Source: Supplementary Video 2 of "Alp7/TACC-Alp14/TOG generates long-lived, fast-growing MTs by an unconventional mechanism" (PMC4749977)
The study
The authors rebuild dynamic microtubules from purified fission yeast (S. pombe) tubulin in flow chambers, without cells, and test how full-length Alp14 and its binding partner Alp7 affect microtubule dynamics.

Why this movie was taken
It compares microtubules without Alp14 (left panel, "S. pombe tubulin") and with 12 nM Alp14 (right panel). The tubulin is single-isoform (α1β) and unlabelled; microtubules grown from it appear as faint grey lines in darkfield. Green is an overlaid fluorescence image of stabilised (GMPCPP) pig brain tubulin seeds labelled with Alexa 488, held on the coverslip by antibodies. Alp14 itself is not visible here. The assay is run at 25 °C; the tubulin concentration is not given for this movie. Each panel has its own clock (h:min:s.ms), running from 0 to about 10 min 47 s, so movie frames are about 3.9 s apart. Scale bars 5 µm.

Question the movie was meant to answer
Does adding Alp14 change how microtubules grow and shrink from the two ends of the seeds, and if so, how?

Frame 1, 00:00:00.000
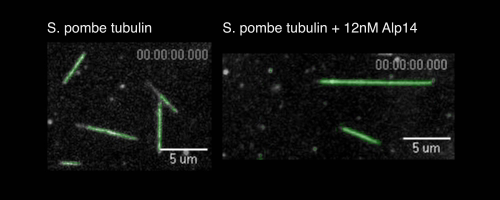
The system is microtubule dynamics reduced to its parts: stabilised GMPCPP pig-tubulin seeds, held on the glass by antibodies, act as templates onto which soluble GTP-bound fission yeast tubulin adds. In this kind of assay with the same tubulin, the plus end grew about twice as fast as the minus end (roughly 0.35 against 0.2 µm/min) and underwent catastrophe about six times as often [PMC3921467]. Hydrolysis of GTP after incorporation leaves a strained GDP lattice protected by a GTP-rich cap, and loss of the cap causes catastrophe and shrinkage back to the seed, which resists disassembly.

Alp14 belongs to the XMAP215/TOG family, whose TOG domains bind tubulin dimers. Other members speed plus-end growth by acting as processive polymerases, so the test is whether 12 nM Alp14 alters growth, catastrophe or shrinkage, and whether it does so at one end or both.

At time zero, both chambers already contain nucleated seeds. With tubulin alone, the long slanting seed and the seed touching the vertical one each carry a faint unlabelled extension of roughly 1–2 µm at one end. With Alp14, the long seed bears a fainter extension of about 0.7 µm at the end away from its fixed neighbouring particle, and the short seed at most a stub. That difference cannot yet be attributed to Alp14, since a single frame shows neither rates nor how long each chamber had been running. Polarity is unmarked, and length alone cannot reveal it: a slow end that rarely collapses can carry more lattice than a fast one that has just shrunk.

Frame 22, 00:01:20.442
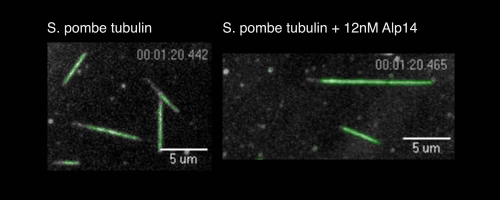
Tubulin addition outpaces loss in both chambers, with each active seed growing mainly from one end. With tubulin alone, the two pre-existing extensions lengthen by roughly 0.4 µm in 80 s. The short lowest seed, nearly bare at the start, gains about 0.8 µm at a steady rate near 0.45 µm/min, faster than either older extension. Its opposite end and the lower end of the vertical seed each lose a stub of roughly 0.3 µm around 1:06–1:10, the only hint of shrinkage so far.

With Alp14, the long seed's faint extension lengthens to about 1.5 µm, at the end away from its fixed neighbouring particle, while the shorter seed stays essentially bare apart from a stub. The long seed's rate, near 0.5 µm/min, matches the fastest control end rather than exceeding it, so there is no sign yet that Alp14 acts as a polymerase here. No long extension collapses in either chamber, suggesting protective caps persist on the growing ends.

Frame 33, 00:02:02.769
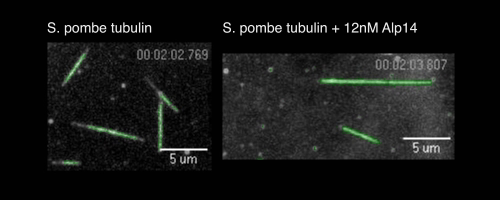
The Alp14 chamber shows its first catastrophe of a long extension, so 12 nM Alp14 does not prevent switching to shrinkage. The long seed's roughly 1.5 µm of lattice persists to about 1:43 and is gone by 1:48. Loss within one 4 s step means shrinkage of at least about 20 µm/min, some forty times faster than its growth. The GTP cap was probably lost, letting GDP-tubulin protofilaments peel apart. Disassembly stops at the GMPCPP seed, which stays intact. By about 2:04 the same end carries a faint stub of roughly 0.4 µm, so re-initiation seems to begin quickly, and the short seed's upper end bears a similar stub.

In the control, no extension collapses. The long extensions barely advance, while the opposite end of the long slanting seed adds roughly 0.3 µm, at about 0.4 µm/min. That shorter end therefore grows faster than the long one and is the better candidate for the plus end. The upper seed adds short stubs at both ends. Fission yeast tubulin alone can thus grow from both ends. Whether Alp14 suppresses the second end or alters catastrophe frequency cannot be judged from one event and two seeds.

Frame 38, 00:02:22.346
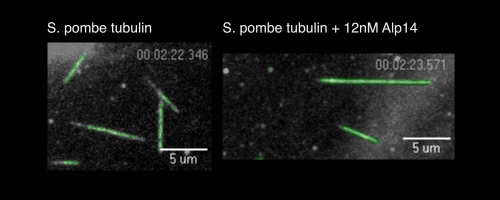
The control microtubules now show a catastrophe too, at the slower end of the upper seed. The roughly 0.5 µm extension that had recently formed there is present at 2:03 and gone by 2:07, so it shrank at 7 µm/min or more. The extension on the opposite end persists and lengthens at least to 2:19, after which drifting out-of-focus haze hides it. One end can therefore lose its cap while the other keeps its lattice, as expected if each end's GTP cap is maintained independently. If the collapsed end is the minus end, as is probable, fission yeast tubulin alone is dynamic at both ends. The other control extensions change little.

With Alp14, the long seed's collapsed end keeps rebuilding: averaged over a few frames, it carries roughly 0.5–0.7 µm of faint lattice by 2:20, about 30 s after its collapse. The short seed's upper end holds about 0.5 µm. Re-initiating growth from a GMPCPP end is therefore not slow here. Both chambers have now shown catastrophe, but these events are too few to compare frequencies.

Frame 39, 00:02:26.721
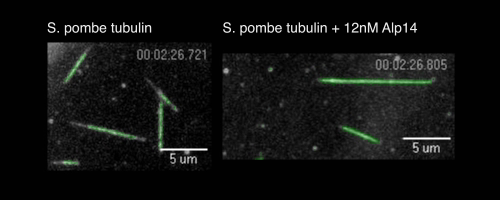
Neither chamber shows a new catastrophe or measurable growth in these 4 s, which is expected because growth near 1 µm/min would add less than 0.1 µm. The haze has thinned, though, and this settles an open point in the control. The upper seed still carries its faint extension at the end opposite the collapsed one, so that lattice survived the other end's catastrophe by about 20 s. This strengthens the view that each end keeps or loses its cap independently. The other control extensions, including those at both ends of the long slanting seed, also persist.

With Alp14, the clearer background shows that the long seed's end beside the fixed particle has no resolvable extension. Its opposite end, which collapsed by 1:48, still carries roughly 0.5 µm of faint new lattice, and the short seed's upper end about the same. These short extensions are near the detection limit in any single frame, but they persist, so both are probably slow growth rather than flicker.

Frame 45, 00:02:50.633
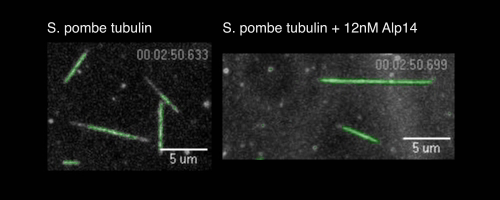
Two of the tubulin-only microtubules undergo catastrophe at their faster, probably plus ends. The short lowest seed keeps at least 1 µm of lattice until 2:39 and is bare by 2:43, so shrinkage was at least about 15–20 µm/min. The upper seed's upper-end extension, long enough to reach the edge of the view, survives until 2:47, then loses most of its length by 2:51, leaving a short stub. Since its opposite end collapsed by 2:07, its two ends failed more than 40 s apart, which further supports independent caps. Fission yeast tubulin alone therefore switches at both ends, and the intact GMPCPP seeds again stop disassembly.

Meanwhile, the long slanting seed adds roughly 0.3 µm at its shorter extension, while its longer one barely changes. Growth and collapse thus coexist in the same tubulin pool, as dynamic instability predicts.

With Alp14, the long seed still carries roughly 0.6 µm of rebuilt lattice a minute after its collapse, so it elongates very slowly if at all. The short seed's upper-end stub has lengthened slightly, to about 0.6 µm.

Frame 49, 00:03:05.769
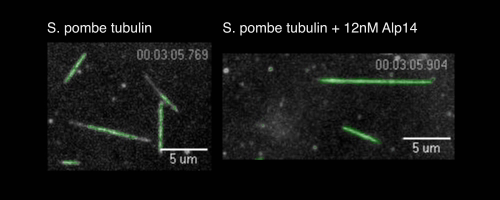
The control microtubules keep growing and shrinking side by side. The upper seed loses its last stub by 2:54, completing the catastrophe, so shrinkage ran all the way to the GMPCPP lattice without rescue. It stays bare to 3:05, and the lowest seed, whose extension was lost by 2:43, shows little new lattice. Meanwhile, the surviving tips, including both ends of the long slanting seed, gain at most about 0.1 µm each, as expected over 15 s at well under 1 µm/min.

With Alp14, the short seed undergoes its first catastrophe. The roughly 0.6 µm that had built up slowly at its upper end for well over a minute is present at 2:55 and gone by 2:58, leaving the seed bare as the haze clears. Because that lattice lasted so long, this was probably loss of an established cap rather than an abortive start. The long seed keeps roughly 0.6–0.8 µm at its previously collapsed end, so one Alp14 microtubule shrinks while the other holds.

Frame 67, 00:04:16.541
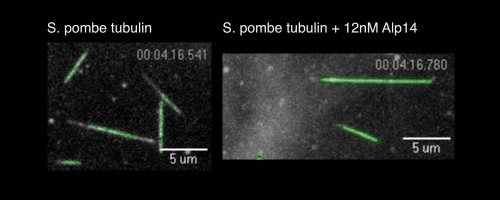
Both chambers are now in a rebuilding phase, with seeds left bare by catastrophe growing again and no clear new collapse. In the control, the lowest seed regains roughly 0.6 µm of lattice at its previously active end, elongating steadily near 0.4 µm/min. The upper seed regains a short stub. The shorter end of the long slanting seed advances by about 0.6 µm, while its longer end adds only about 0.2 µm, and the shorter end of the seed touching the vertical one gains a few tenths of a micrometre. Growth therefore occurs at both ends but is consistently faster at one, probably the plus end.

With Alp14, the long seed's rebuilt extension lengthens gradually from about 0.7 to 1.2 µm, near 0.45 µm/min and no faster than the control. The short seed's upper end restarts by about 3:20, some 20–25 s after it was stripped, and reaches roughly 0.8–1 µm by 4:16. Its rate slightly exceeds that of the control's fast ends, a first hint of polymerase activity, though the length is close to the resolution limit. Opposite ends show no clear growth.

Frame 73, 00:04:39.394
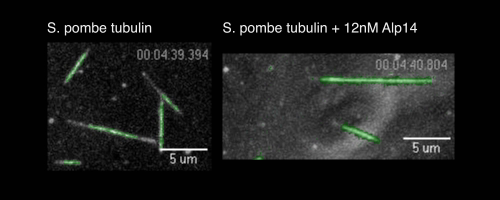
Growth continues slowly in the control, and no seed in either chamber shows a clear catastrophe over these 23 s. With tubulin alone, the shorter extension of the long slanting seed gains roughly 0.3 µm, bringing its tip almost to the vertical seed, which may soon obstruct it. The regrowing lowest seed adds perhaps 0.2 µm, while the longer extensions barely change. The slanting seed's shorter end has now outgrown its longer end throughout, so it is probably the plus end; the longer extension is probably slow minus-end lattice that has simply not collapsed.

With Alp14, the long seed's rebuilt extension becomes clearer as the haze thins, at roughly 1.3 µm, so its restart has produced lasting lattice. The short seed's faint upper-end extension also lengthens, to somewhat over 1 µm, though a band of haze blurs its tip. Their opposite ends still show no resolvable growth. That contrasts with the control and is consistent with Alp14 favouring one end, although two seeds cannot establish it.

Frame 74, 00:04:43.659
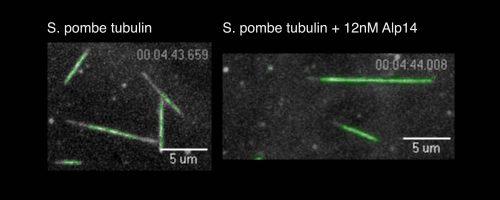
Neither chamber shows a resolvable growth step or a catastrophe in these 4 s, but the thinner haze confirms that both Alp14 seeds carry substantial new lattice. The short seed's upper-end extension is faint but continuous at roughly 1–1.2 µm, and its far part was already dimly present at 4:39. It has elongated at very roughly 1 µm/min since 4:16. The long seed's rebuilt extension measures about 1.3 µm, after much slower growth.

The two Alp14 seeds therefore differ. The short seed's rate is somewhat above the 0.4–0.7 µm/min of the control's fast ends, which keeps polymerase activity plausible, while the long seed's rate falls within the control range. Uneven loading of Alp14 onto the two tips is one guess, since Alp14 itself cannot be seen. The opposite Alp14 ends remain without clear extensions, while the control's long slanting seed keeps lattice at both ends, so the one-end bias persists.

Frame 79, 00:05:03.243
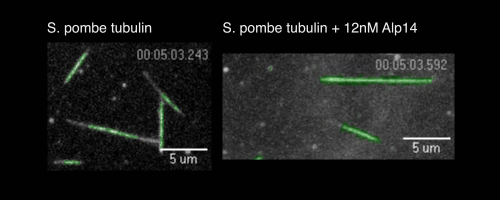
The long Alp14 seed undergoes a second catastrophe at the same end as the first, so more than two minutes of steady growth did not leave a lasting cap. The roughly 1.3 µm extension is present at 4:44 on the Alp14 clock and gone by 4:48, giving shrinkage of at least about 18 µm/min, similar to the first Alp14 collapse and the fastest control collapse. Disassembly again stops at the GMPCPP seed, which remains essentially bare to 5:03. Alp14 therefore permits repeated cycles of slow growth and rapid collapse.

The short Alp14 seed keeps its extension through this collapse, probably lengthening to about 1.5 µm by 5:00 before haze obscures its tip, so the collapse reflects loss of one tip's cap rather than a chamber-wide change.

No control extension collapses. The shorter extension of the long slanting seed now appears to reach the vertical seed, while the others barely change.

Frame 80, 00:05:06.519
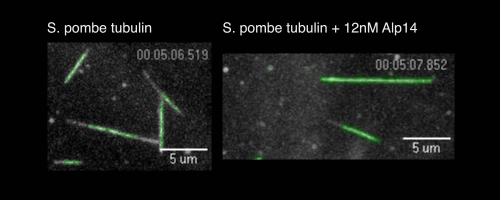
The Alp14 short seed still holds and extends its microtubule about 20 s after the long seed's extension collapsed. As the haze thins, its lattice reappears as a faint, continuous line of roughly 1.5–1.9 µm from the upper end. That lattice was almost certainly there at 5:03, hidden by background, so this is not a burst of growth within 4 s. Compared with about 1 µm at 4:43, it implies growth of very roughly 1.5 µm/min. Over similar intervals the control tips gained at most about 0.3 µm, so the polymerase reading gains some support, though from one microtubule with a poorly defined tip.

The opposite end of this seed remains without a clear extension, keeping the one-end bias, and the long seed shows no clear regrowth.

In the control, no tip visibly grows or collapses. The slanting seed's shorter extension still meets the vertical seed, so contact has not yet triggered catastrophe.

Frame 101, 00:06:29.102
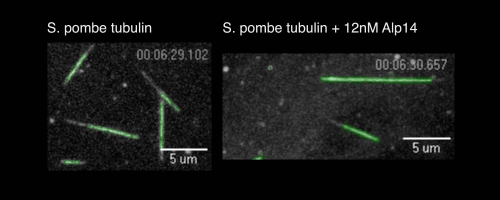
The Alp14 short seed loses its extension between 5:08 and 5:16 on its own clock, then rebuilds at the same end. It has a stub by 5:35–5:51 and roughly 1.6 µm of faint lattice by 6:30. Growth near 1.4 µm/min, about twice the fastest control end, makes polymerase activity more plausible. The long seed behaves differently: it slowly regains about 0.8 µm at its active end, then loses it between 6:21 and 6:25, its third catastrophe. Its previously inactive end, beside the fixed particle, now carries a faint extension of about 1 µm, so Alp14 does not exclude growth from a second end.

In the control, catastrophe strikes several faster ends. The lowest seed loses its regrown extension by 5:50. The slanting seed's shorter, probably plus-end extension meets the vertical seed until about 6:09, is partly shortened at 6:13 and gone by 6:17; contact may have contributed, but not promptly. The neighbouring seed's shorter extension also disappears between 6:13 and 6:17, while both longer, slower extensions persist.

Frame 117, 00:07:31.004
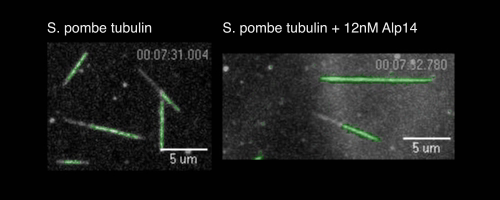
Alp14 supports the longest uninterrupted growth so far: the short seed's upper end lengthens from roughly 1.6 to 3–3.5 µm in about a minute, without catastrophe. The rate, again near 1.5 µm/min, is sustained over much more lattice than before, strengthening the case for polymerase activity at one, probably plus, end. The opposite end stays bare. The long seed again shows the other side of the system: the faint extension of about 1 µm beside its fixed particle collapses at about 6:40, and its opposite end rebuilds only a short extension of roughly 0.6 µm before haze rises.

The control's best surviving long extension gains only about 0.3–0.4 µm. Its upper seed loses at least 1 µm of upper-end lattice between 6:37 and 6:41 but gradually grows a stub at its other end, while the vertical seed's lower extension, over 1 µm long, is present at 7:23 and gone by 7:27. The slanting seed's collapsed shorter end regrows about 0.5 µm, and the lowest seed elongates at both ends, confirming bidirectional growth without Alp14. The Alp14 long seed has now grown from both ends too, so whether Alp14 affects the slower end remains open.

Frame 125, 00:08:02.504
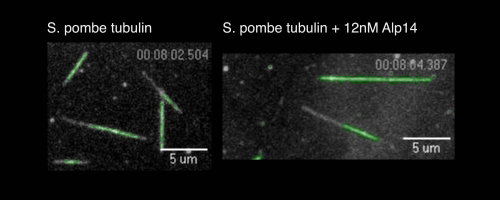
Alp14's short-seed microtubule now grows at its fastest sustained rate. Its upper-end extension lengthens from roughly 3–3.5 to nearly 5 µm in about 32 s, or about 2.5–3 µm/min. It advances progressively, without pausing or collapsing. That is up to twice my earlier 1.5 µm/min, although haze near the starting tip makes the change in rate uncertain. Probably, Alp14 at this plus end repeatedly delivers tubulin through its TOG domains, and the fast addition keeps a GTP cap ahead of hydrolysis. The opposite end stays bare, as does the long seed, so nucleation and elongation can differ sharply in the same chamber.

Control tips gain at most about 0.3–0.4 µm, several-fold less. The long slanting seed still grows at both ends and the lowest seed mainly at one. The neighbouring seed's shorter end regains a small stub, while its long extension appears to recede by about 0.5 µm, far short of a full catastrophe. This is the clearest support so far for Alp14 accelerating one end, though it rests on one microtubule.

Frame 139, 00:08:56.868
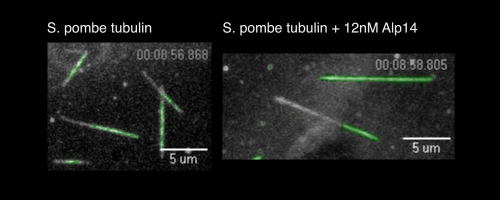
The Alp14 microtubule sustains fast polymerisation, lengthening from nearly 5 to about 8 µm in 54 s, or roughly 3.3 µm/min. Its tip advances at a fairly even pace, reaching and passing a small fixed particle without stalling or collapsing. The acceleration I was unsure of therefore looks real, as expected if Alp14 keeps raising tubulin addition at this probable plus end. Why this seed grew at only about 1.5 µm/min earlier is unclear; variable Alp14 occupancy at the tip is one guess. The seed's opposite end stays bare, and the long seed shows little more than a stub.

The control's long slanting seed shows ordinary dynamic instability at its shorter, faster end. It grows by about 0.5 µm, at roughly 0.6–0.7 µm/min, until 8:53, then loses its roughly 1.3 µm by 8:57, shrinking at about 18 µm/min or more. Its longer extension persists, again showing independent ends. The vertical seed regrows lattice at its lower end. Beside the upper seed, an unlabelled microtubule about 2 µm long becomes visible at a sharp angle to its upper end by 8:18. No extension had been visible there at 8:06, and growth could not produce it in 12 s, so it probably landed from solution.

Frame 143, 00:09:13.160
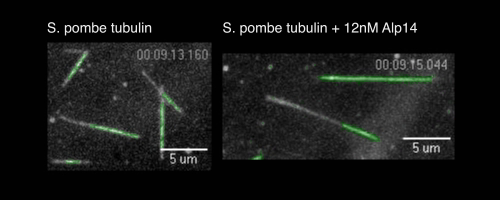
The Alp14 microtubule keeps polymerising without a visible pause, so this probable plus end has kept its cap through several µm of growth. Its lattice lengthens by about 0.7–0.8 µm in 16 s, to roughly 8.6 µm, at about 2.5–3 µm/min. That is close to the previous minute, so growth has probably settled at a steady rate rather than still accelerating. The long extension now curves gently away from its seed, probably because only the seed is anchored and the new lattice is free to bend in solution. The seed's opposite end remains bare. The long seed has restarted, with roughly 0.6 µm of faint lattice at its usual end and probably a faint extension at the other, both growing far more slowly than the short seed.

In the control, the lowest seed adds at most about 0.2–0.3 µm, near the resolution limit, while the other long extensions barely change. The slanting seed's collapsed end stays essentially bare. No tip collapses in either chamber. The contrast in growth rate therefore persists, although the fast rate still comes from one Alp14 microtubule.

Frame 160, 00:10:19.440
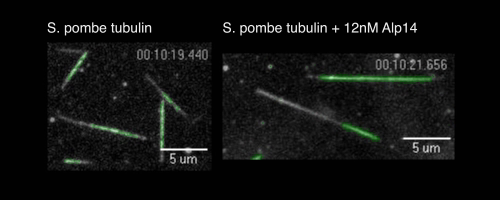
The Alp14 microtubule keeps growing without catastrophe but slows, so my suggestion of a settled rate near 3 µm/min was wrong. It lengthens from about 8.6 to 9.8 µm, averaging roughly 1.1 µm/min. Variable Alp14 occupancy or changing tip structure could cause this; Alp14 itself is unseen. The long Alp14 seed extends slowly from both ends, reaching roughly 1.3 µm at its usual end, at about 0.5 µm/min, and a fainter 1 µm or so beside the fixed particle. Two seeds in one chamber thus still grow at different rates.

Control catastrophes resume. The vertical seed loses its short upper extension between 9:56 and 10:04, the upper seed its short upper-end extension between 10:08 and 10:12, and the lowest seed over 1 µm from one end by 10:19, while their other ends keep lattice. The neighbouring seed's long, slow extension loses about 0.7 µm between 9:44 and 9:52, then stops with over 2 µm left. This is a partial loss followed by rescue, which is common at fission yeast minus ends in this assay [PMC3921467]. The long slanting seed's stripped end regrows about 0.7 µm, and the microtubule lying against the upper seed lengthens by about 0.6 µm. Alp14's longest microtubule still outgrows these tips, but by less than before.

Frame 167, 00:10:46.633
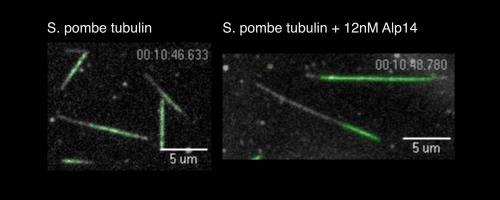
The long Alp14 microtubule stalls without collapsing, so its probable plus end still alternates between fast growth and near-pause. It gains at most about 0.3 µm in 27 s, reaching roughly 10 µm. Its curvature and brightness change early on, probably because the free lattice swings relative to the surface. The long Alp14 seed holds about 1.3 µm at its usual end, while the extension at the other end persists and reaches roughly 1.5 µm. Alp14 therefore does not abolish growth at either end of this seed.

In the control, the vertical seed loses its roughly 1 µm lower extension between 10:27 and 10:31, shrinking at about 14 µm/min or more. The microtubule lying against the upper seed has shortened by about 1 µm in the last frame, so its free end probably began a catastrophe, while other tips barely change.

Overall, the movie supports Alp14 accelerating one end without preventing catastrophe, but the fast growth comes from a single microtubule.

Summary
Stabilised seeds nucleate fission yeast tubulin. Growing tips probably survive behind GTP caps, and losing a cap brings rapid shrinkage, usually all the way to the seed. With tubulin alone, microtubules grew from both ends but unequally. One end of each seed grew at about 0.3–0.7 µm/min and collapsed repeatedly (2:39–2:54, 5:42–5:50, 6:09–6:17, 6:37–6:41, 7:23–7:27, 8:53–8:57, 10:08–10:31). The other grew at about 0.1–0.3 µm/min and rarely collapsed. In this kind of assay the faster, less stable end is the plus end [PMC3921467], so the longest control extension, about 1.2 to 3.5 µm over the movie without collapse, is probably minus-end lattice.

With 12 nM Alp14, the long seed made short extensions at about 0.5 µm/min and lost them at 1:48, 4:48 and about 6:25, restarting within about 30 s after the first loss. Its opposite end built about 1 µm, lost it near 6:40 and regrew. The short seed lost its extension at 2:58 and 5:08–5:16, then rebuilt at one end, reaching 3–3.5 µm by 7:31, about 8 µm by 8:57 and about 10 µm by the end. It peaked near 3.3 µm/min before slowing.

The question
The movie answers partly. Alp14 probably accelerates growth at one, presumably plus, end: the short seed's microtubule reaches about 3 µm/min, at least four times the fastest control end (8:02, 8:57, 9:13). The fission yeast relative Dis1 tripled growth without a strong effect on shrinkage or catastrophe [PMC5201023], and Alp14's tubulin-loaded TOG assembly is modelled to fit only plus ends [PMC6251626]. The long seed's growth, however, stayed within the control range. Alp14 does not prevent catastrophe: the two Alp14 seeds collapsed at least six times. Shrinkage was mostly too fast in both chambers to give more than lower limits, so no change is detectable. The short seed's opposite end stayed bare but the long seed grew from both ends, so effects on minus ends remain unresolved. With only two Alp14 seeds, unmarked polarity and one fast microtubule, catastrophe frequency cannot be compared reliably.

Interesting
1. Growth with Alp14 was uneven: about 1.5, then 3.3, then near zero µm/min on one microtubule, and only about 0.5 µm/min on the other seed. In another movie of this paper, seeds in 50 nM Alp14 alone grew at roughly 0.7–1.4 µm/min and also collapsed repeatedly. Alp14 occupancy or tip structure may vary. I am fairly sure of the variation, not its cause. Imaging labelled Alp14 alongside tip position would test it.

2. The neighbouring control seed's long, slow extension grew to roughly 3.5 µm, then lost about 0.4 µm near 7:57 and 0.7 µm at 9:44–9:52, stopping each time on yeast lattice. Rescue is common at fission yeast minus ends and rare at plus ends in this assay [PMC3921467], which fits the polarity inferred here. I am fairly confident of the partial losses, less so of the polarity. Polarity-marked seeds and faster imaging would test it.

3. An unlabelled microtubule appeared at a sharp angle to the control's upper seed by 8:18, already about 2 µm long. Its free end then grew by about 1 µm over two minutes and receded in the last frame. It appeared far too fast for growth, so it probably landed from solution and stuck there; a bent extension of the seed is less likely. I am moderately confident. Labelled yeast tubulin or washing out free microtubules would distinguish them.

